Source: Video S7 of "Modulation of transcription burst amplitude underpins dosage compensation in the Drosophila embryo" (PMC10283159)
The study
The authors film transcription of four X-linked genes in living Drosophila embryos, nucleus by nucleus, and compare males with females. Each embryo is sexed by PCR after imaging.

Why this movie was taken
It is a representative embryo for one gene and one sex, most likely a male carrying hntMS2 (24 MS2 loops in the 5' UTR of the X-linked gene hindsight). Magenta is maternally supplied His-RFP, marking nuclei. Green is MCP-GFP, which binds MS2 loops in nascent RNA, so a bright green spot in a nucleus is an active transcription site, brighter with more transcribing polymerase. Single panel: maximum intensity projection of a dorsal view, 40x objective, 50 planes 0.7 µm apart, covering nuclear cycle 14. The printed clock runs from 0 to about 1 h 3 min. Scale bar 30 µm.

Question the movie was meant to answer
When, where and in how many nuclei is the tagged gene transcribed during nuclear cycle 14, and how does the signal at individual sites change over time?

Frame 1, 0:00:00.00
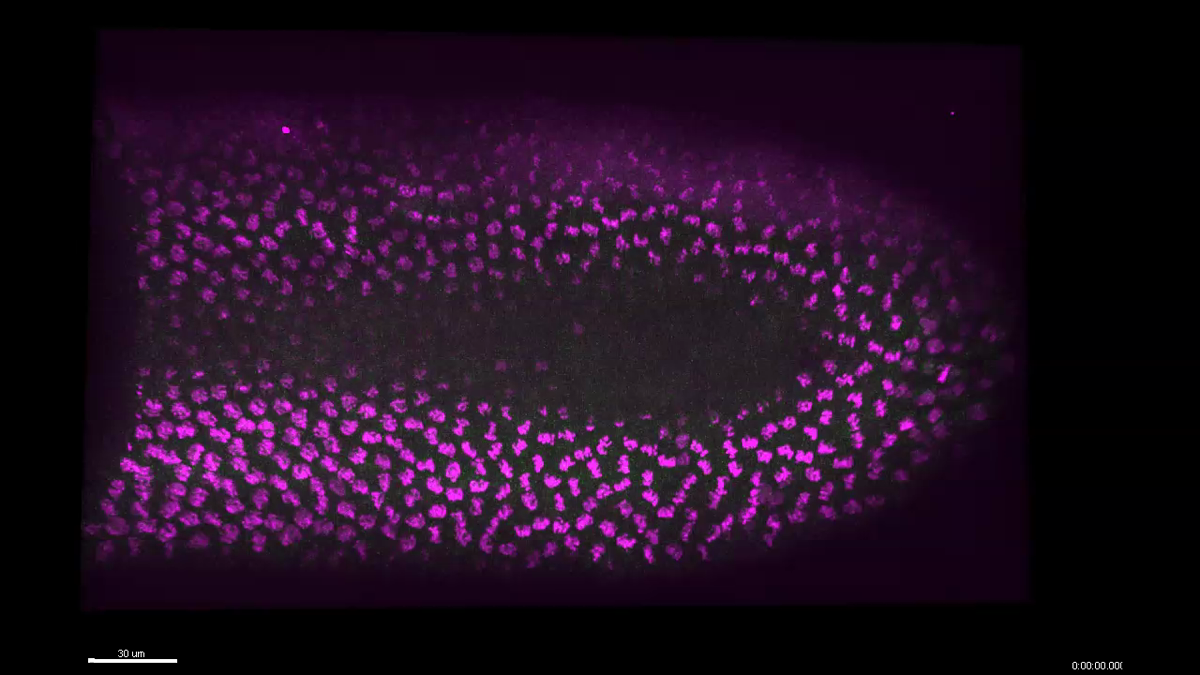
This Drosophila embryo is still a syncytium: its nuclei lie beneath the surface in shared cytoplasm and divide almost in step, without cell membranes between them. After the thirteenth division comes the long interphase of nuclear cycle 14, when cells form and large-scale zygotic transcription begins. Polymerases on the tagged X-linked gene, probably *hindsight*, would make RNA with MS2 loops near its start, so MCP-GFP should gather at each active locus. In other work, *hindsight* is switched on by high BMP signalling along the dorsal midline, in the future amnioserosa. A male has one X, so at most one tagged locus per nucleus before replication; the experiment asks whether and when its output matches a female's two.

The nuclei are now in mitosis, probably the thirteenth: His-RFP marks compact, ragged chromosome masses about 9 µm apart. Many at the cut-off end of the field are rounded, like prophase or prometaphase, while bar-like plates, some perhaps starting to separate, are commoner toward the curved pole, suggesting a mitotic wave with that pole ahead. MCP-GFP is only a faint haze without convincing spots, as expected when condensed chromosomes halt transcription. The nucleus-poor dorsal strip probably lies outside the imaged stack, rather than lacking nuclei.

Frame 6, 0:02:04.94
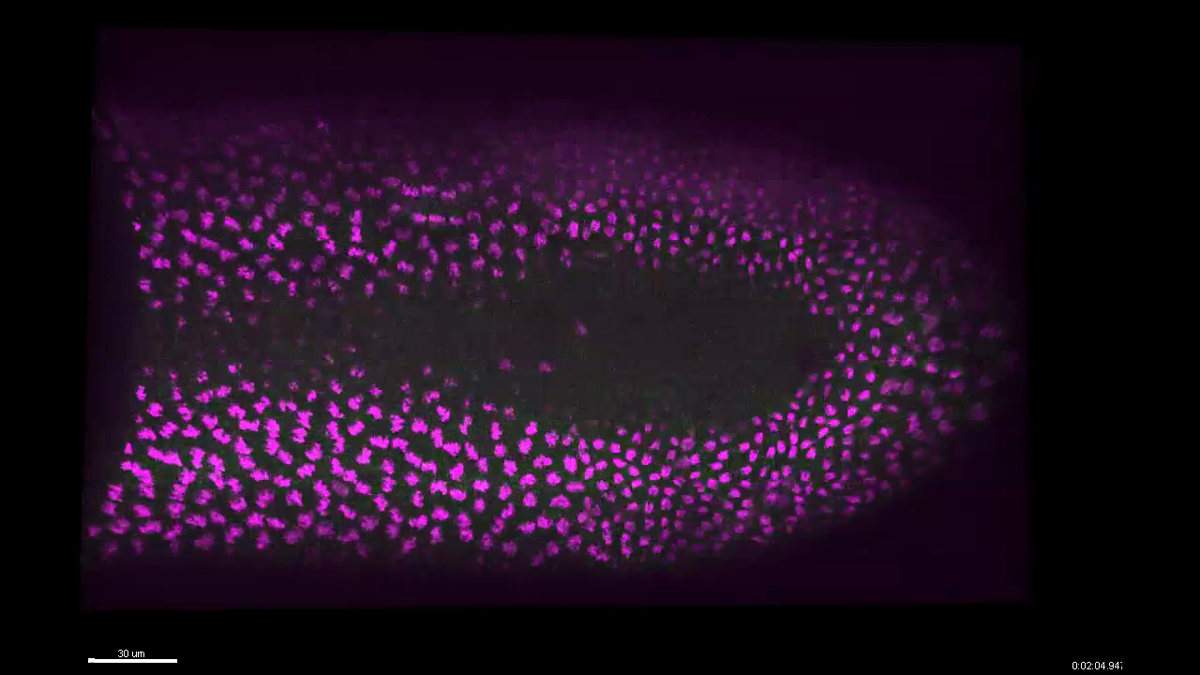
The chromosomes are now separating in a wave that starts in the half of the embryo toward the curved pole and spreads toward the cut-off end. Plates in the polar half hold until about a minute in, so those I thought might be separating at the start were probably still in metaphase. They then split within one or two frames into paired, compact His-RFP masses, leaving daughters far more closely spaced. Nearer the cut-off end, the rounded masses have become bars, so those nuclei have reached metaphase but not anaphase. The front covers tens of micrometres in half a minute, around 1 µm/s.

At each nucleus, APC/C presumably triggers cohesin cleavage. In other work, the sweep reflects a Cdk1 activity wave through the shared cytoplasm, which sets mitotic timing. Some nuclei at the very tip still look undivided, so the wave may have begun just behind it.

No persistent MCP-GFP spots appear, consistent with transcription staying off while chromosomes are condensed.

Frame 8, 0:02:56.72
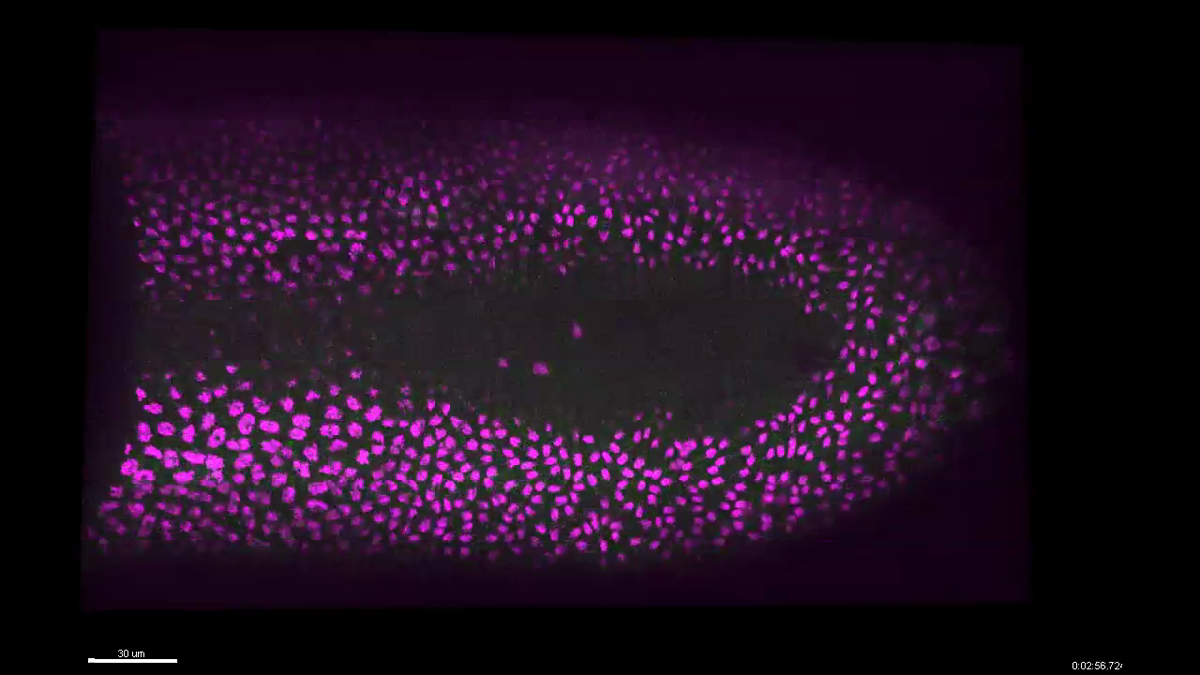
The anaphase wave has now crossed nearly all of the visible embryo, so the thirteenth division is finishing as the syncytium nears cycle 14. Nuclei toward the cut-off end, still in plates two minutes in, have split into small, crowded His-RFP masses all along one flank. On the other flank, a patch near that end still has broad or ring-like masses, probably sister sets just parting or seen along the spindle axis. Some lag may come from depths being scanned at different moments.

The front covered roughly 40 µm in one interval and perhaps 100 µm in the next on the faster flank, so my 1 µm/s was too low; 2–3 µm/s is a better estimate, suiting a Cdk1-timed wave rather than a diffusing signal.

Behind it, daughters near the pole have become fuller, more evenly spaced ovals, probably in telophase, with spindle remnants pushing them apart. MCP-GFP shows only fleeting specks, so transcription has not visibly resumed.

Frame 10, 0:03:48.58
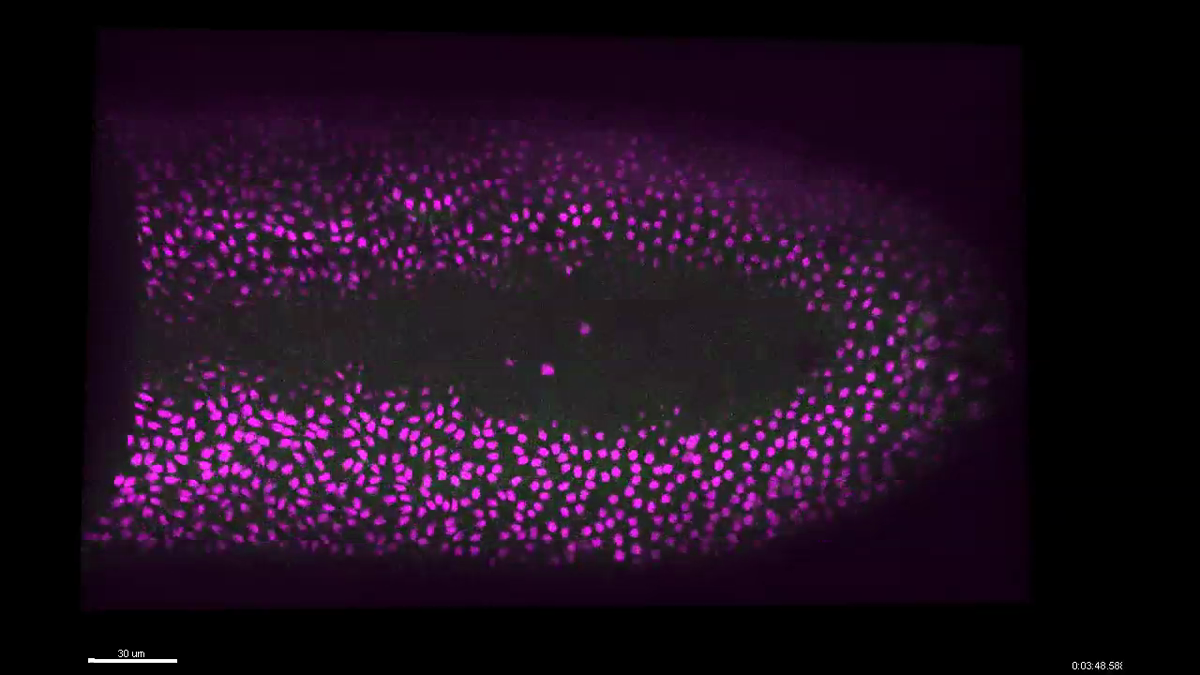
The thirteenth division is now past chromosome separation everywhere I can judge it, and the syncytium is entering nuclear cycle 14. The lagging patch near the cut-off end divided within about half a minute: its broad His-RFP masses, still about 9 µm apart at the last note, have become small daughters roughly 6 µm apart, as expected when nuclear number doubles on a fixed surface. Most were therefore probably still in metaphase or just entering anaphase, not already parted.

Those daughters are still elongated and unevenly spaced, while the older ones toward the pole are rounder and more regularly arrayed. This gradient probably reflects nuclear envelope reassembly and spacing by astral microtubules.

The few isolated nuclei in the dorsal gap stayed undivided and drifted 2–3 µm together toward the pole. They are probably yolk nuclei, which in other work stop dividing earlier, carried by cytoplasmic flow.

MCP-GFP still forms no lasting spots, so the tagged gene has not detectably restarted.

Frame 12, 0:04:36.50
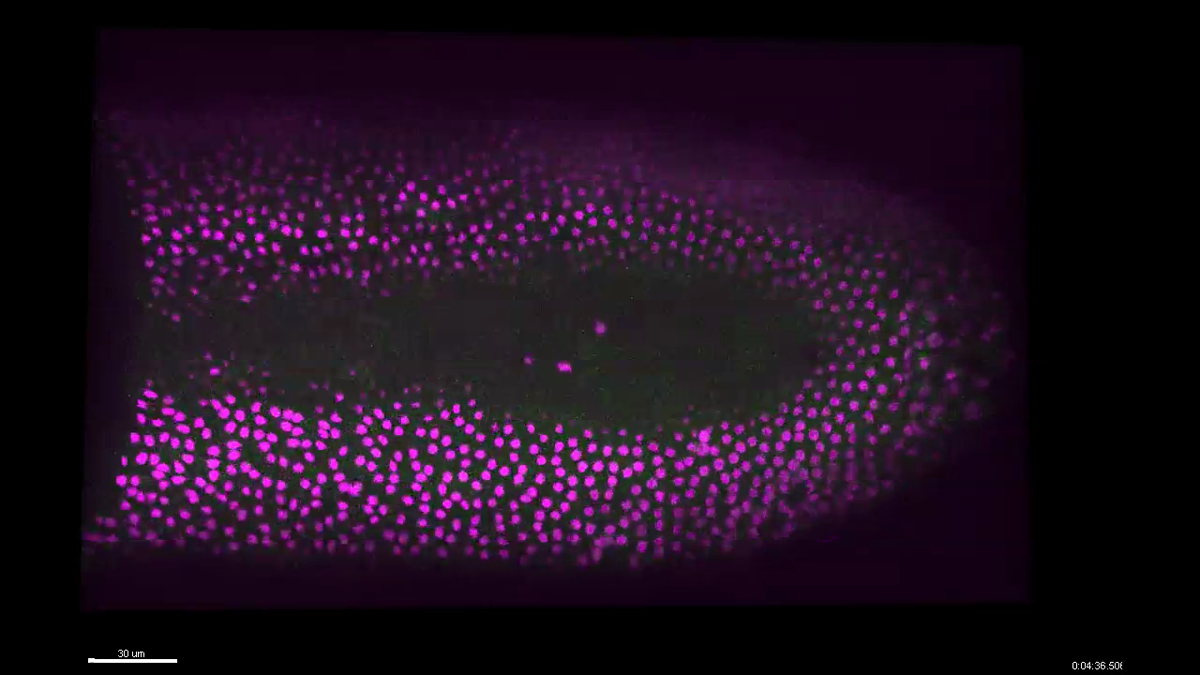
The syncytium is settling into nuclear cycle 14 interphase: daughters that were elongated and crowded toward the cut-off end have become round and more evenly spaced, so the gradient left by the mitotic wave is fading. Most of this happens in the later half of the interval, as the late-dividing region catches up with the polar half. The nuclear envelopes are probably closing and importing protein while asters from neighbouring centrosomes push nuclei apart. A few near the gap still touch. Nearer the pole, His-RFP has become dimmer, as expected if chromatin is decondensing, though a change in depth could contribute.

The presumed yolk nuclei travelled another 5–6 µm toward the pole at a steady 0.1 µm/s, and surface nuclei along the nearby gap margin moved similarly. The cortex and interior therefore seem to flow together there, probably driven by post-mitotic actomyosin contraction.

MCP-GFP still marks no lasting sites; the tagged gene remains undetectably active.

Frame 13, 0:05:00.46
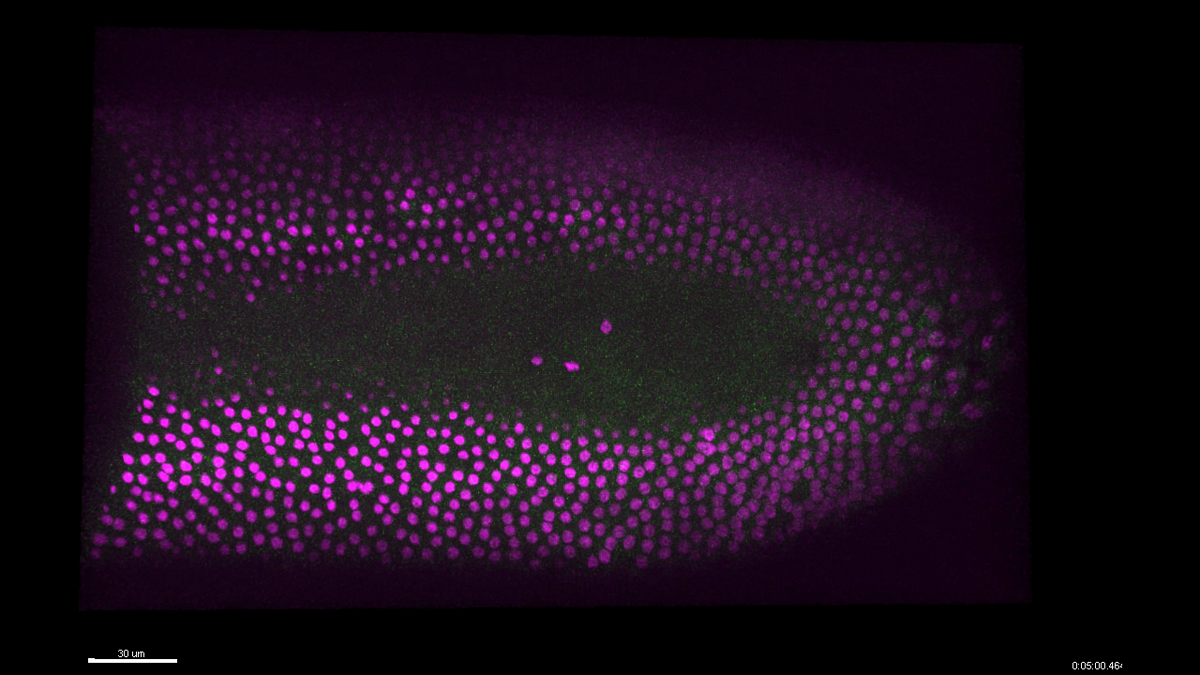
The young cycle 14 nuclei are probably closing their envelopes, importing protein and decondensing their chromatin. Over these 24 s, the small, angular His-RFP masses become smoother, rounder and slightly larger. Part of the smoothing is sharper video encoding, but the rounding and dimming look real. Toward the pole and along one flank, nuclei now appear as paler, fuller discs, as expected when the same histone spreads through a larger volume. Nuclei on the other flank near the cut-off end remain brightest and most compact, matching their later anaphase, though imaging depth may contribute.

Spacing also evens out: several daughters that touched near the gap now have narrow spaces between them, probably through continued aster-driven separation. The presumed yolk nuclei move another 2–3 µm toward the pole, so the flow continues at about 0.1 µm/s.

MCP-GFP shows only fine grain, equally present in the nucleus-poor gap, so this is background rather than transcription. The tagged gene remains undetectably active.

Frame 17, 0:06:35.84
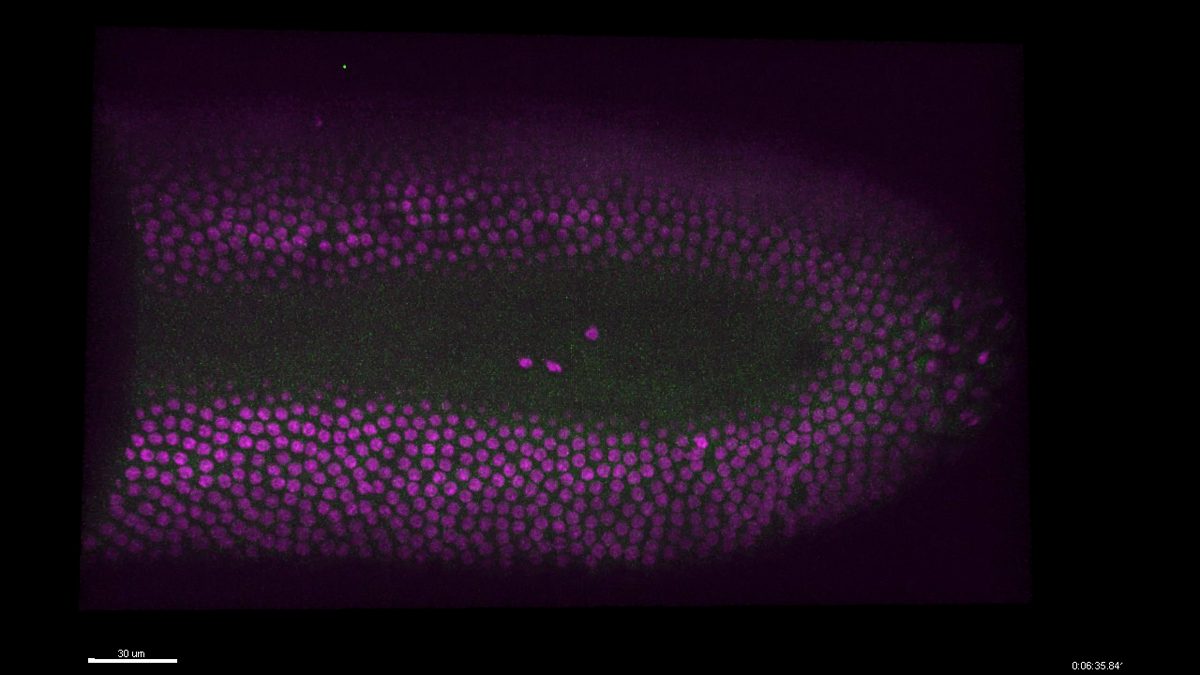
The cycle 14 nuclei are now rebuilding interphase volume: they import protein through new pores and decondense their chromatin. His-RFP dims steadily from about 5:24 as compact masses swell into pale, faintly mottled discs. Their width at half brightness grows from about 3.2 to 3.8 µm, some 60% more volume if they grow as spheres. The late-dividing flank has largely caught up, and neighbours form a regular, close array, the template for cellularization.

The presumed yolk nuclei go about 1–2 µm farther, halt by about 5:48, then move back 4–5 µm toward the cut-off end. Mid-embryo surface nuclei turn back with them by 2–4 µm, so cortex and interior reverse together, perhaps as post-mitotic contraction relaxes. Nuclei closer to the cut-off end are still carried about 5 µm poleward until 5:48 and then pause, so reversal has not reached them; those near the pole barely move.

Bodies at the curved tip stay bright, irregular and widely spaced, and some form short bars. They are probably pole cells, which divide independently. That would make this pole posterior, so the undivided nuclei I noted there would say little about where the wave began.

MCP-GFP still marks no persistent nuclear site, so the tagged gene remains undetectably active.

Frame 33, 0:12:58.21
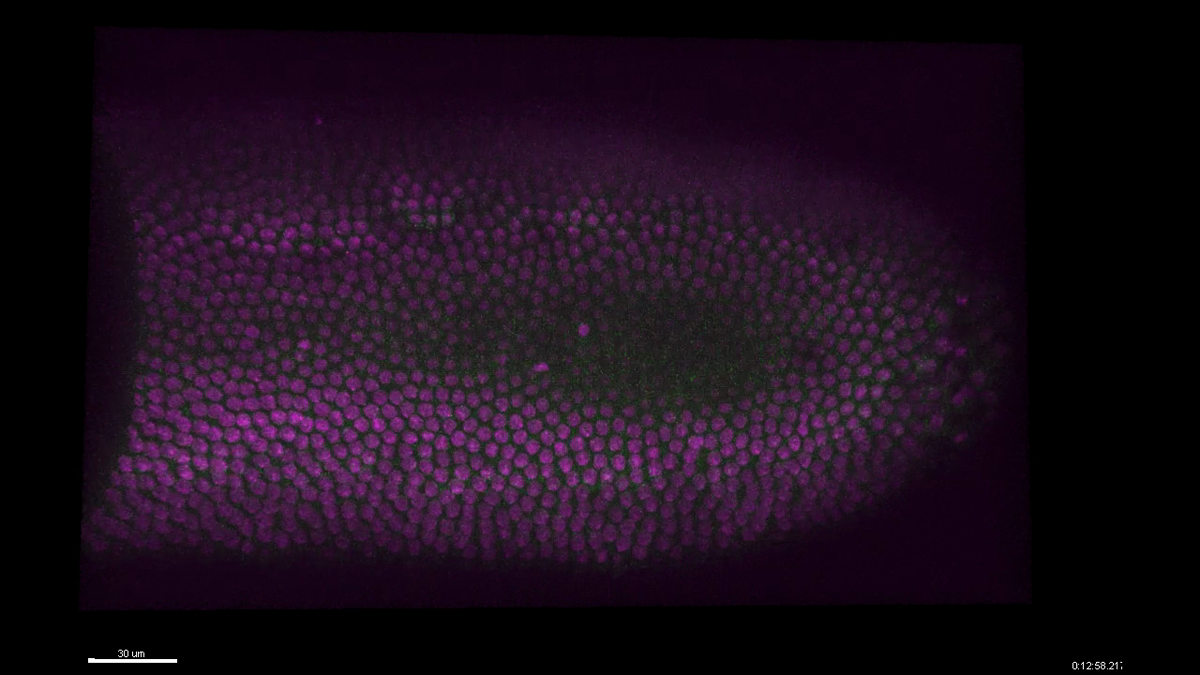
Cycle 14 nuclei finish their lateral swelling early in this interval. The discs reach nearly 5 µm across by about 8–9 min and then change little in width or His-RFP brightness, so import and decondensation probably slow. The tissue also springs back: the presumed yolk nuclei and the mid-embryo surface sheet run another 4–7 µm toward the cut-off end. By about 7:48 the yolk nuclei are within 1–2 µm of where they were before the division, and they then hardly travel. Such a return suggests elastic recoil of the cortex after the mitotic wave; in other syncytial embryos these waves also displace nuclei mechanically (PMC3813724).

The missing dorsal nuclei now come into view. Faint discs enter the strip from about 9:47, mostly from the cut-off end and flanks, until only an oval roughly 90 µm long remains. They arrive dim, in regular rows and without dividing, supporting my view that the strip lay above the imaged stack. In other embryos all nuclei move 5–8 µm inward as they elongate in this stage (PMC1794437), which would bring them in, though focus drift could contribute. One yolk nucleus fades, probably into deeper yolk.

MCP-GFP forms no lasting spots, only grain. But *hindsight*'s expected domain is this dorsal strip, so my earlier calls of inactivity really covered only the flanks and pole; the midline is just becoming testable.

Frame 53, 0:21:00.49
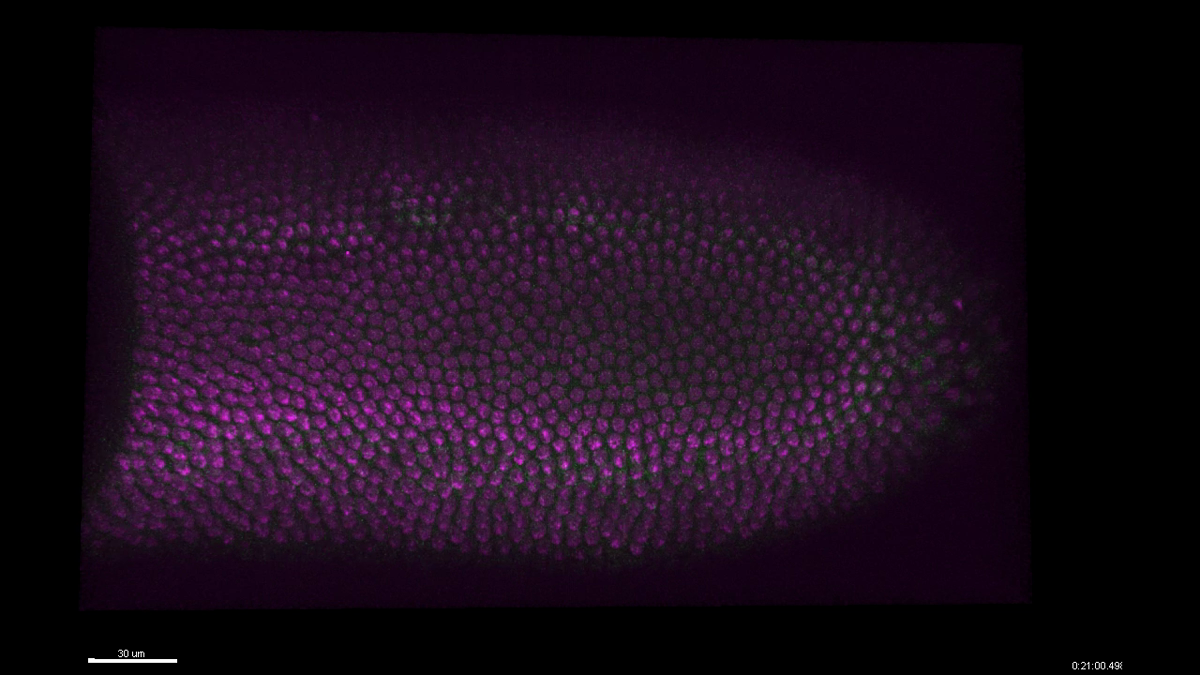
The cycle 14 nuclei are reorganising their chromatin. Evenly mottled discs develop one or a few bright His-RFP concentrations, clearest on the better-imaged flank from about 17–18 min and more distinct by 21 min. These are probably chromocentres, where pericentromeric repeats cluster into compact heterochromatin. In other embryos this matures in cycle 14, as the longer interphase allows late satellite replication and HP1 accumulation. Nuclear diameter and packing hardly change, so lateral swelling has largely ended.

The dorsal sheet also becomes continuous: dim nuclei fill the oval from its margins inward, mostly by 17–18 min, without dividing. This confirms that the gap reflected imaging depth. Both presumed yolk nuclei fade by about 15:44, probably sinking or being hidden beneath the incoming sheet.

MCP-GFP gives only isolated one-frame specks, even outside the embryo, so these are noise. About 18 min after anaphase, the midline shows no detectable transcription, although its dimmest nuclei could hide weak sites.

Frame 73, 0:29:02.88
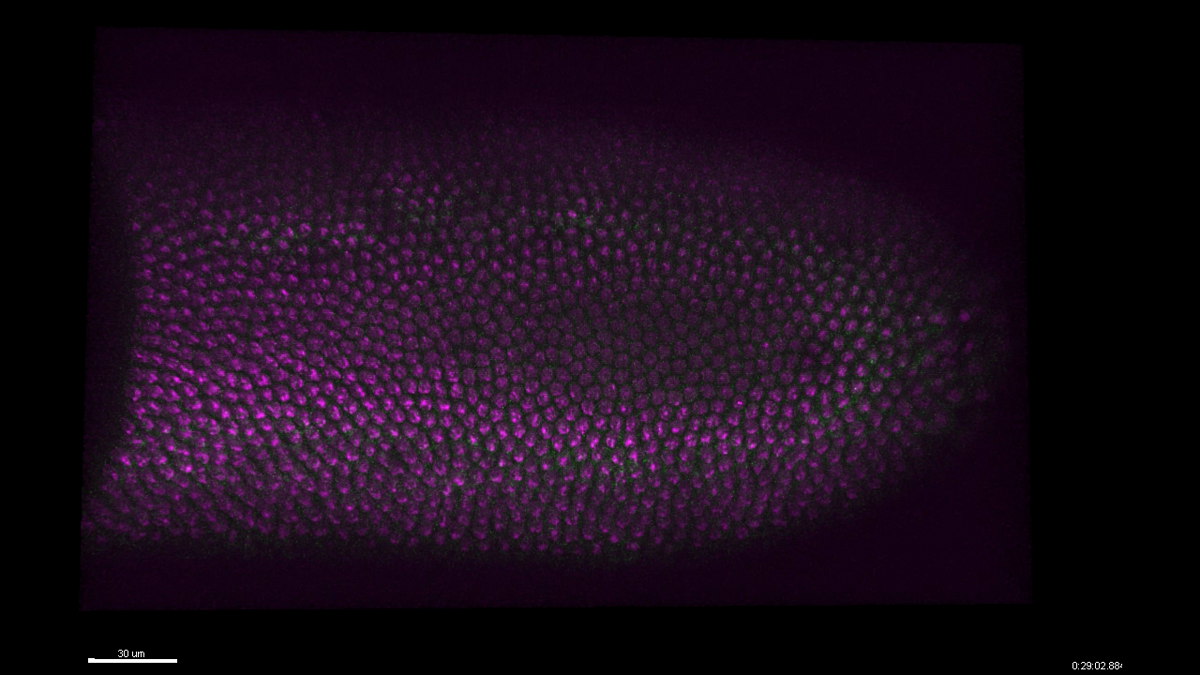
The cycle 14 nuclei continue to gather their repeats into heterochromatin. From about 24–25 min, His-RFP concentrates further into bright chromocentres on the flanks, and similar foci appear gradually across the dorsal rows toward the cut-off end, which were pale, even discs at 21 min. The bright part of many nuclei there looks narrower and less round, perhaps because they are lengthening perpendicular to the surface during cellularization. Nuclei neither divide nor rearrange noticeably.

An oval of dorsal nuclei nearer the pole stays pale, with few foci. In other cycle 14 embryos, centromeric heterochromatin lies apically, so the stack may be catching mainly the basal parts of these nuclei. The rows gaining foci could then be partly shifting into the stack as well as maturing.

MCP-GFP shows two brilliant specks near 25 min and one near 26 min, each gone by the next view and so not sustained transcription sites. A different signal appears only in the last two views, about 26 min after anaphase: a single faint, compact spot in a nucleus near the curved pole, present in both. It could be the first active locus of the tagged gene, but so brief a record cannot settle that. Elsewhere the gene remains undetectably active, though apical loci at the midline could still be missed.

